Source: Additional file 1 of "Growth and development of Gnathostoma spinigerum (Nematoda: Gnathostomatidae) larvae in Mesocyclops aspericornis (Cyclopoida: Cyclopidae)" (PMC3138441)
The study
The authors let laboratory-reared freshwater copepods (M. aspericornis) eat newly hatched second-stage larvae of the parasitic nematode G. spinigerum, then follow the size and form of the larvae for up to 12 days. Groups of 80 copepods, 14 days old, were given 400, 700 or 1,200 larvae.

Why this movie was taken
It shows larvae inside a whole infected copepod, whereas the measured larvae were dissected out. Single-panel light microscopy view; no stain or fluorescent marker is mentioned, so colours are not reporters. The worm-like bodies are the larvae; the larger animal around them is the copepod. The text cites the movie when describing early third-stage larvae at day 7 after infection, but the exact age, dose and number of larvae filmed are not stated. No clock, frame interval or scale bar is given. The framing differs between the first and last frames; whether it is the same copepod throughout is not stated.

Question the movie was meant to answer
Do the larvae move inside the copepod, and if so, how and where?

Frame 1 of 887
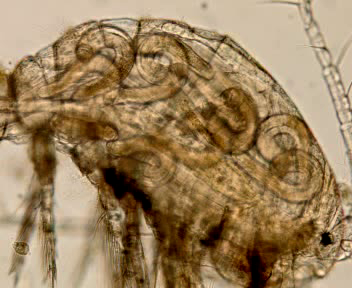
A freshwater copepod is carrying several *Gnathostoma* larvae, apparently in its haemocoel, the fluid-filled body cavity between gut and cuticle. The host's single dark eye marks the head, its swimming legs hang from the ventral side, and the body narrows toward the urosome at the far end. From other work, swallowed second-stage larvae penetrate the copepod's gut wall, enter this cavity, and grow and moult into early third-stage larvae, ready for the next host. A nematode moves by contracting longitudinal muscles on opposite sides of its body against a pressurised internal fluid and elastic cuticle, so it can only bend, coil and push against its surroundings.

Here at least five thick-bodied larvae lie coiled or looped, from just behind the eye region along the dorsal side to the rear thoracic segments, with others deeper and out of focus. They are long relative to the space, so coiling probably reflects both confinement and active bending. Their size fits grown larvae rather than fresh hatchlings, but stage cannot be confirmed without a clear view of the head bulb. The host's cuticle and limbs look intact despite the load. One frame cannot show movement; the test is whether coils tighten, slide or change segment.

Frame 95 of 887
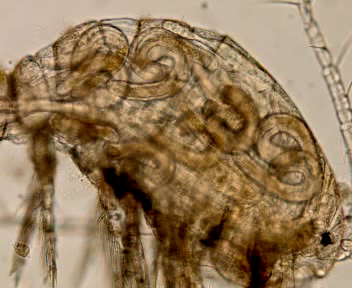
The larvae are alive and bending under their own power, which answers the first part of the question. The copepod's eye, limbs and back stay put while neighbouring larvae change shape differently, so host movement cannot be carrying them passively.

The larva nearest the eye opens its two overlapping coils into one long loop, then folds back into a double coil. The larva farther back along the dorsal side changes from a nearly concentric spiral to an S-shaped double curl, and the rearmost one shifts its folded limbs within its loop. These reversals fit alternating contraction of dorsal and ventral body-wall muscle, with the pressurised body and cuticle restoring length.

Yet each larva stays in roughly the same region: this is coiling and uncoiling in place, with no clear travel along the host. Crowding by the cuticle, gut and other larvae probably turns propulsive bends into local turning. Whether they can migrate between segments remains open.

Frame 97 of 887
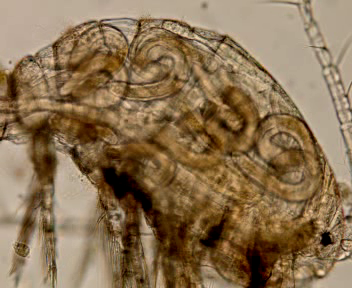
The larvae keep bending within the places they already occupy, and the movement includes the deeper animals as well as those under the back. In the larva nearest the eye, the inner coil shifts within the double loop and narrows the gaps it encloses, while its outer curve stays against the host's cuticle. The middle larva and the rearmost one change at least as much, and the spiral larva also adjusts its inner turn, so all four animals under the back are active even over this brief step. The host's ventral side and eye stay put, so the animals are bending themselves.

Deeper in the thorax, part of another larva shifts and its edge becomes clearer. Toward the rear legs, a blunt, rounded end, probably a larva's, also comes into clearer view. A small slide or a tilt into focus could explain either change, and the illumination is falling at the same time. The soft tissue between the larvae shifts slightly too, probably pushed by them, though gut movement is possible. No larva visibly changes segment, so this supports local bending but not migration.

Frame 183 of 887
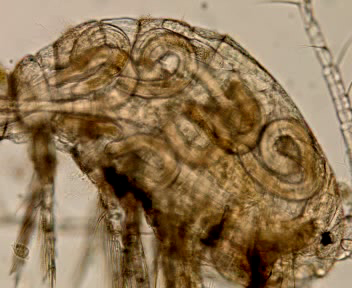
The larvae now slide parts of their bodies along the cavity as well as coiling, although none leaves its region. In the dorsal spiral larva, the coil loosens and a stretch of body lines up along the host's back, ending headward in a rounded tip. A second, pale and straight length runs beneath it toward the middle larva's coil. The two overlap midway and look like one body there, but at other moments the tip lies clear of the pale length, which therefore probably belongs to the middle larva. The pale length drops out of view as the middle larva refolds and reappears by the end, by withdrawal and reach or by leaving focus. Its paleness would fit the oesophageal front end, since the intestine behind is usually darker.

The larva nearest the eye winds from a double loop into a single inward spiral, pivoting against the cuticle, while the middle larva opens its coil into a hook. The blunt end near the rear legs now joins an arched body, supporting its identity as a larva. Space seems to permit short reaches; travel between regions remains unseen.

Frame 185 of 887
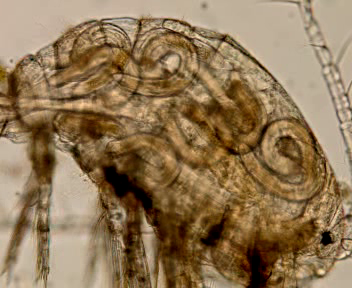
The copepod's rear swimming legs swing slightly toward the tail, by about half a larval body width at their tips, the first limb movement noted here. The shift is abrupt, within two frames, while the eye stays in place, the leg bases hardly move and the trunk edges forward only slightly; bristles of the legs in front are displaced too. A weak twitch of the host's own leg muscles would explain this and would mean it is still alive under its load, but fluid flow or pressure from the larvae could also bend the legs. A small rounded body by one leg tip disappears at the same step. It had kept its place until now, so it is more likely an attached epibiont or settled particle, shaken off or turned out of view, than a free swimmer; ciliate epibionts occur on *Mesocyclops* in other work (PMC9805443).

Inside, the larvae adjust only a little. The pale straight length is sharper and still runs into the middle larva's dark coil, separate from the dorsal spiral larva's tip, which favours its belonging to the middle animal. The rearmost larva rearranges its folded limbs, while the one nearest the eye hardly changes. No larva leaves its region.

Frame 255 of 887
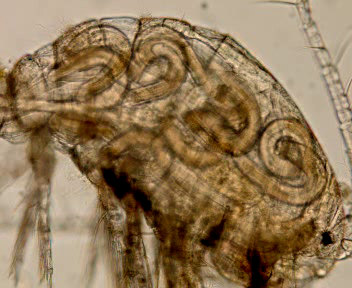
The larvae keep switching between tight and open coils, each probably alternating muscle contraction on its two sides within a confined space. The larva nearest the eye opens its inward spiral into a figure of eight, then rolls up again, ending close to where it started.

The dorsal spiral larva does more: a blunt end pushes far headward along the host's back, reaching close to a segment border, withdraws as the body winds tightly, and then the coil opens into a broad hook. This strengthens the case for reach and withdrawal, but the end could be head or tail. During the reach the pale straight length stays faintly visible as a second body below the blunt end, which again favours the middle larva as its owner, although the two line up when the hook opens.

The middle larva folds its inner arm further, and the one by the rear legs loosens its coil into an arch. No larva changes region. Early in the interval the host's rear leg tips drift part of the way back headward and then stay still, as expected of relaxing muscle, elastic recoil or settling fluid after the twitch.

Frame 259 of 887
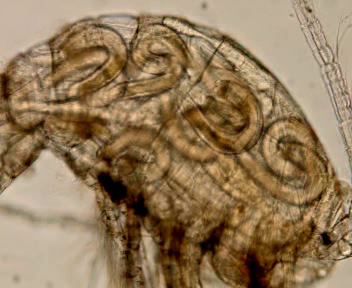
The copepod itself is alive and still has working limb muscle. Its rearmost swimming leg swings from hanging beneath the body to pointing toward the tail within about two frames, and stays there. A swing this large, with the legs in front shifting far less, is hard to explain by drift or larval pressure, so the smaller leg movement noted earlier was probably a host twitch too. In another cyclopoid, the escape kick of the swimming legs runs from the rear pair forward (PMC10784515); here only something like the first part of such a stroke is visible.

At the same step the host's rear trunk shifts tailward by about a third of a larval body width, the middle of its back rises slightly and its ventral side drops, while the eye hardly moves. The trunk is probably flexing or rolling, and it carries the larvae with it, so small displacements now are partly passive. The pale straight length beside the dorsal spiral larva fades as the host moves, so tilt or refocusing explains this as well as withdrawal. The coils otherwise change little, and every larva keeps its region.

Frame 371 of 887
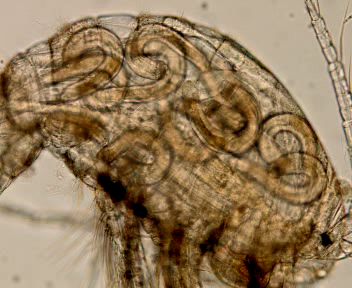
The larvae keep bending in place, and the dorsal spiral larva reaches headward once more. A straight length of its body slides forward under the host's back, and midway through the interval a blunt, rounded tip is plainly visible near a segment border, though about a body width short of its previous reach. The length stays extended to the end, so this is a held reach rather than a quick probe. Body-wall muscle contracting against the cuticle and neighbouring larvae could drive the push.

That closed tip lies beside the pale straight length, which runs separately into the middle larva's coil. This again favours the middle larva as its owner, although the two overlap later. The middle larva also swings its inner arm upright, then folds it back.

The larva nearest the eye opens into a figure of eight, rolls up, and opens again, while the rearmost alternates between coil and hairpin. The host's antenna shifts early, but its trunk stays put, so these bends are active. No whole larva changes region.

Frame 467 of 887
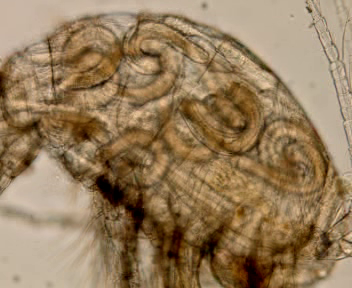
The larvae go on coiling and reaching in place, and the dorsal spiral larva's reach now looks cyclical. Its straight length presses headward under the host's back, then midway curls back and bends inward, exposing its blunt tip beside the pale straight length. It then extends again and ends with a rounded tip near the segment border. So the reach I called held is repeatedly made and withdrawn, probably as bending waves work against the cuticle.

The separation at the turn again favours the pale length belonging to the middle larva. Where it meets that larva's coil, pale body gives way abruptly to dark, as an oesophagus–intestine junction would, though overlap could mimic this. The middle larva's other arm also shows a short, pale rounded end, perhaps its tail.

The larva nearest the eye folds from its figure of eight through an S into an inward spiral, and the rearmost closes its hairpin into a coil. Focus shifts late, so final fading, including the pale length's, is not evidence of movement. No larva changes region.

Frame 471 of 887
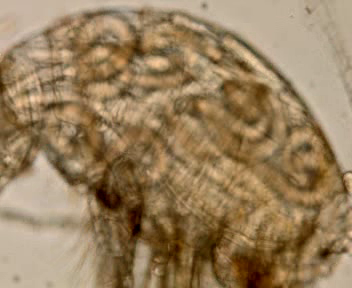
The copepod's trunk shifts, probably by flexing or rolling slightly, and it carries its larvae along. The coils in the back all move a short way headward and dorsally within a few frames, while the leg bases below stay nearly in place. Such a shared, abrupt shift fits a contraction of the host's trunk muscle, although pressure from the mount could also tilt the animal. It is passive transport, not larval migration: the coils keep their order and regions.

Focus also changes strongly, so new coil outlines here are weak evidence of bending. The rearmost larva now looks like stacked loops and the one nearest the eye like an open hook, probably because each coil winds through depth and a different level is now in view. The dorsal spiral larva's blunt tip is lost in the blur, which does not show that it withdrew. The fine lines now crossing the rear trunk may be host muscle bands or cuticle folds.

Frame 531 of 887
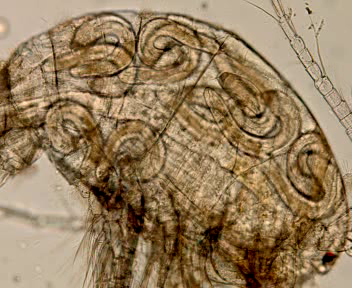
The larvae remain in their own regions and keep bending, and refocusing shows how they share the cavity. Four lie in a row under the back and at least two more lie coiled above the leg bases, one of them deep in the thorax. Clear fields separate many of the coils, so they are packed around host tissue rather than visibly tunnelling through it.

While focus is poor, only gross changes count. Once it recovers, the larva nearest the eye tightens from a loose S into an inward spiral, and the deep thoracic larva rearranges its inner turn. The middle larva shows a dark, blunt arm beside a paler, tapered end that lengthens slightly; these may be its two ends, but no head bulb is resolved. The dorsal spiral larva is coiled near the segment border, with no certain reach.

Early on, the host's antenna shifts closer to its back and stays there, probably driven by its own muscle. Fine cross-striped bands in the mid-trunk favour muscle for some lines noted earlier.

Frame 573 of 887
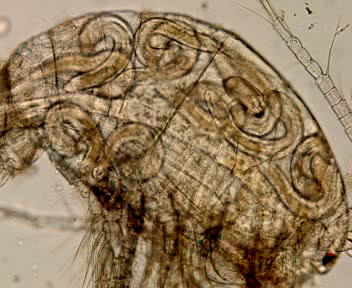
The larvae are still bending independently, with the strongest movement now in the rearmost dorsal animal. It opens its stacked loops into a broader S: the lower arm slowly swings into a slant and its pale end shifts slightly ventrally, while the dorsal curve stays against the cuticle. The host's trunk holds still, so this is active, probably a bend passing along the body with the cuticle as a brace.

The dorsal spiral larva opens its inner turn, yet its paler, rounded arm keeps reaching tailward beneath its neighbour's coil. Territories can thus overlap at the edges without either animal moving through; the arm's late fading may be a focus change. The larva nearest the eye reshapes its inner hook, and the middle larva's pale tapered end appears shorter, by withdrawal or tilt.

The two coils above the leg bases barely change, perhaps resting or more tightly confined. A fine side branch on the host's antenna swings outward, by muscle or fluid drift. No larva migrates.

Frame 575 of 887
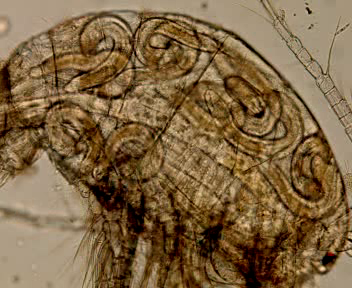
The rearmost dorsal larva shows the closed end of its upper arm more clearly, but which end it is stays open. The arm finishes in a pale, rounded tip set off from the darker body by a narrow dark line. That outline could fit the head bulb of *Gnathostoma*, which from other work carries rows of hooklets in third-stage larvae. No hooklets are resolved, however, and the line may only be where the dark gut stops or a fine fold of the host's cuticle crossing the larva.

The dark content begins only about one body width behind the tip, which is short for a head: in advanced third-stage larvae the oesophagus is long, very roughly a quarter of the body (PMC7724840). The pointed, pale end on the lower arm looks much the same, with the dark intestine stopping abruptly just before it, so gut shading does not tell head from tail here. Both ends lie on the tailward side of the coil, free to probe toward the host's urosome.

The upper tip was already faintly visible a few frames earlier, and the illumination drops sharply at this step, so contrast rather than a push reveals it. The other larvae barely change, and none leaves its region.

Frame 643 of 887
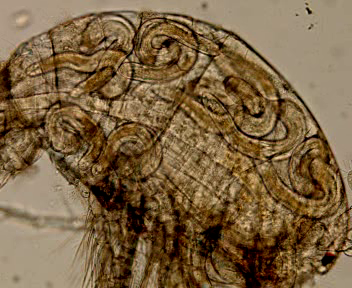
The larvae keep working within their own coils, and the two rear dorsal animals use the narrow space between them. The rearmost larva's tailward arm changes from a simple arch to a shallow wave and its pale end advances slightly toward the urosome, by about a third of a body width, as expected if alternating muscle contraction passes a bend along the body. The border between pale tip and dark body sharpens without showing a waist, as a gut boundary would, so the head-bulb reading becomes weaker.

The dorsal spiral larva's arm comes clearly into view beneath its coil, its rounded tip held against the neighbour's loops for much of the interval. This supports the earlier overlap of territories, though sharper focus contributes. The middle larva and the one nearest the eye only adjust their inner folds, while the coils above the leg bases mainly change in clarity.

The host's antenna moves steadily away from its back and out of view, by slow muscle action or drift. The trunk holds still, and no larva migrates.

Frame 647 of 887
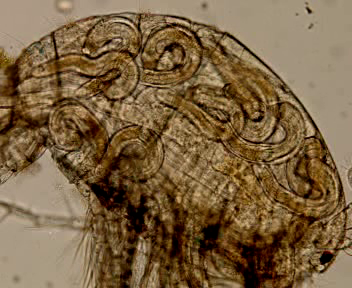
The copepod contracts or rolls its trunk again, and its larvae are carried along. Within about two frames the base of the urosome and the coils along the back shift headward by a third to half a larval body width, with the back also moving ventrally. The leg bases hardly move, and the eye with the larva beside it shifts slightly the other way, toward the tail. Rear and head thus draw together, which fits the host's longitudinal trunk muscles pulling its segments into one another, although some roll is likely.

The rearmost larva's pale, tailward end moves forward with the telescoping rear segments, so its displacement is mostly passive; only its inner fold seems to tighten slightly afterward. The dorsal spiral larva's arm is no longer clear beneath its neighbour, but the twitch also changes focus and tilt, so withdrawal is uncertain. The clearer outlines of the middle larva's folds have the same limitation. No larva changes region.

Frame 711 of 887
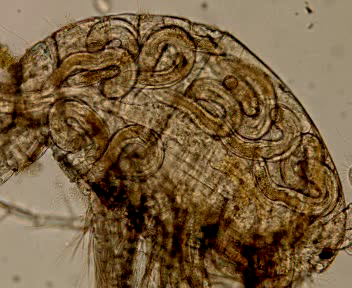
The rearmost dorsal larva pulls its tailward arm back, undoing its earlier reach toward the urosome. The long shallow wave crossing the segment border gradually becomes a shorter, steeper arch that turns ventrally near the border, while the upper loop stays braced against the cuticle. Stronger muscle contraction on the inside of the bend would fold the arm this way, although some of it may have tilted out of focus. The host's rear trunk creeps headward slightly, too little to account for this.

The dorsal spiral larva reshapes its inner turn, and its lower arm again overlaps its neighbour's loop, so any withdrawal after the twitch was brief. A tapered end, probably its own, becomes clearer headward under the back. Among the middle larva's folds, a round outline appears, fades and returns, probably a body end turning toward the viewer. The larva nearest the eye bends its lower arm more sharply; the coils above the leg bases barely change. No larva migrates.

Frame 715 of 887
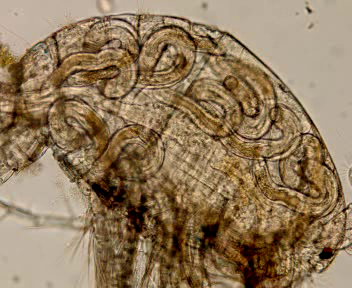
The larvae essentially hold their postures over these few frames. The rearmost larva keeps its steep tailward arch with the upper loop braced against the cuticle, the dorsal spiral larva keeps its open inner turn, and the round outline among the middle larva's folds stays put, as it should if it is a body end pointing toward the viewer. The host's trunk and legs are also still.

The contrast in pace fits two kinds of muscle at work: the larvae's bends develop gradually over many frames, probably as slow body-wall contractions against internal pressure and crowded neighbours, whereas the main displacement of the host's leg and trunk twitches at 259 and 647 was over within about two frames.

The inner turns of the two coils above the leg bases look softer or lighter, but the brightness and rendering of the whole view change together, so this is not evidence of uncoiling. No larva migrates.

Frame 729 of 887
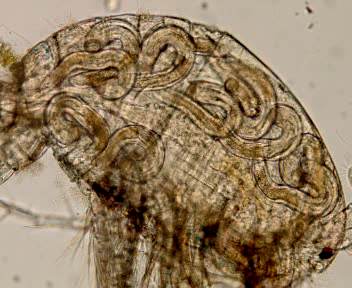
The three rear dorsal larvae resume gradual, independent bending while the host's trunk and legs stay still, so these movements are active. The dorsal spiral larva opens its inner turn as its lower arm straightens and slants tailward, still overlapping its neighbour's loop. Easing contraction on the inside of the bend would let internal pressure and the elastic cuticle straighten that arm. The rearmost larva smooths the kink in its tailward arm into a single broad arch. In its upper loop, a dark, streaked patch gradually becomes a round outline, probably a body end or sharp fold turning toward the viewer.

The middle larva's persistent round outline now looks continuous with a short inner arm, supporting its reading as a body end. A smaller round outline beside its headward loop fades as that loop appears rounder, by withdrawal or tilt. The coils above the leg bases mainly gain clarity, and the larva nearest the eye barely changes. No larva leaves its region.

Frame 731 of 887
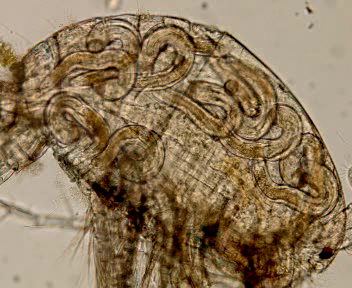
The larvae almost hold their postures over these two frames, with the only convincing change in the rearmost dorsal animal. Its round outline and the adjoining edge of its upper loop shift very slightly headward, and the underside of its tailward arm looks a little more sharply arched. The segment border beside it and the neighbouring dorsal spiral larva stay put, so a host twitch is unlikely to have carried it. This is probably a small continuation of its slow body-wall bending, although an abrupt compression update could exaggerate so small a step.

The round outline moves together with the loop edge, which fits a body end or fold belonging to this larva, but does not tell head from tail. The dorsal spiral larva keeps its open inner turn and overlapping lower arm, and the middle larva, the one nearest the eye and the coils above the leg bases show no clear bending. No larva migrates.

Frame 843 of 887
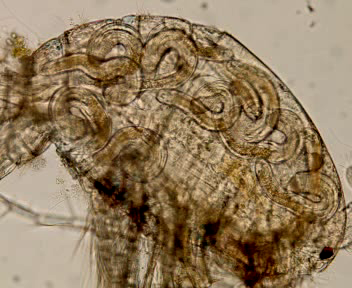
The rearmost larva opens its arm toward the urosome again, only partly recovering its earlier reach. Its narrow, closed tip comes into view early, about one and a half body widths beyond the segment border, by extension or a tilt into focus. From there it gains little: the steep tailward arch gradually flattens into a shallow wave, and the tip swings dorsally instead. Muscle easing on the inside of the bend and tightening on the outside would do this. The coils stay behind, so it is a reach rather than migration.

The copepod's rear trunk meanwhile creeps headward by about half a larval body width over tens of frames, while its eye stays put, and carries the rear coils along. This is much slower than its twitches; slow muscle shortening, larval pressure or settling of the mount could cause it. It cannot by itself produce the change in the arm's shape.

The middle larva's inner turn rounds up, and its tailward arm shows a blunt, closed tip continuous with its darker body. This may be the short pale end seen before the refocusing, but identity across that gap is insecure. The larva nearest the eye refolds its inner arm into a small hairpin. The dorsal spiral larva's overlapping arm fades late, by withdrawal or tilt.

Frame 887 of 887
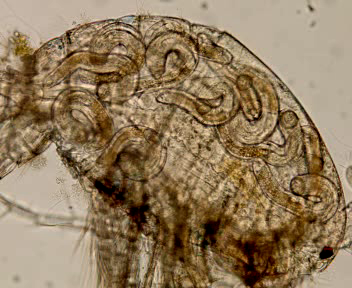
The larvae are still bending actively to the last frame, each within its own region, while the host's eye and segment borders stay nearly still. The rearmost larva gives up part of its reach: its shallow tailward wave gradually becomes a steeper arch, its narrow end slanting ventrally. Tightening muscle on the inside of the bend would produce this.

The dorsal spiral larva folds its inner turn into a thick hook whose blunt, closed end becomes plain midway, then blurs against its lower arm. The tapered end headward under the back, now clearly closed, may therefore belong to a neighbour rather than to this larva as I suggested. The middle larva pinches its round inner turn into a narrow fold.

Toward the head, several rounded outlines sharpen, including one in the coil nearest the eye. Focus contributes, and none shows hooklets.

The movie thus shows repeated coiling, reaching and withdrawal in place, with short overlaps between neighbours and no whole larva migrating. Crowding probably limits travel, but this short record cannot exclude it at other times.

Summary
Several grown *Gnathostoma* larvae, at least six by frame 531, share a living copepod's body, apparently in its haemocoel. Each bends probably by contracting body-wall muscle on alternate sides against internal pressure and elastic cuticle, braced by host cuticle and neighbours.

By frame 95, neighbouring larvae were coiling and uncoiling out of step while the host stayed still. Up to frame 467, bodies also slid along the back, and the dorsal spiral larva's blunt tip repeatedly reached headward and withdrew, going farthest between 185 and 255. Near frames 185, 259, 471 and 647, the copepod twitched legs or shifted its trunk, and the trunk shifts carried larvae passively. Tilt and refocusing between about 467 and 531 changed which coils were visible, so individual identities are less secure across that gap.

The rearmost larva reached about two body widths past a rear segment border by 643, withdrew its arm by 711, had partly re-extended it by 843, and partly withdrew by 887. Between 731 and 843 the host's rear trunk also crept slowly headward. Times are frame numbers because real time is unknown.

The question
The larvae do move inside the copepod, and the movie answers this clearly. Independent shape changes with a still host (frames 1–95, 531–573, 715–729) show active bending. How they move is mostly answered: they coil, uncoil, fold, and reach or withdraw part of the body (259–467, 647–843), although the muscle mechanics are inferred. Where is only partly answered. They work along the dorsal thorax from near the eye to the last segments before the urosome, and above the leg bases, overlapping at the edges. I saw no whole larva migrate, but the refocus, overlapping bodies and unknown duration mean slower or hidden travel cannot be excluded. Stage is also unconfirmed.

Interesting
1. The heavily loaded copepod still moves its legs and probably its trunk (185, 259, 471, 647). Larvae may spare host muscle, keeping the host mobile. I am fairly sure of the leg twitch at 259. At 647 the rear and head ends drew together, which favours trunk muscle, but mount pressure or roll could contribute. Compare swimming and muscle structure across larval loads.

2. Larvae mostly occupy separate coils, overlapping only at their edges (531, 711, 887). Crowding, host tissue or mutual avoidance could cause this. The pattern is clear in this plane, its cause is not. Map larvae in three dimensions at different doses, and film hosts with one larva.

3. The rearmost larva withdraws and partly re-extends what looks like the same arm (643, 711, 843, 887). This could be probing or simply confined undulation. I am fairly confident of the reversal, less of its extent because tilt hides the tip at 711, and I do not know which end reaches: both arms end in similar short pale tips, and no head bulb was resolved. Track high-resolution, time-calibrated movies, mark head and tail, and compare larvae in channels of different widths.

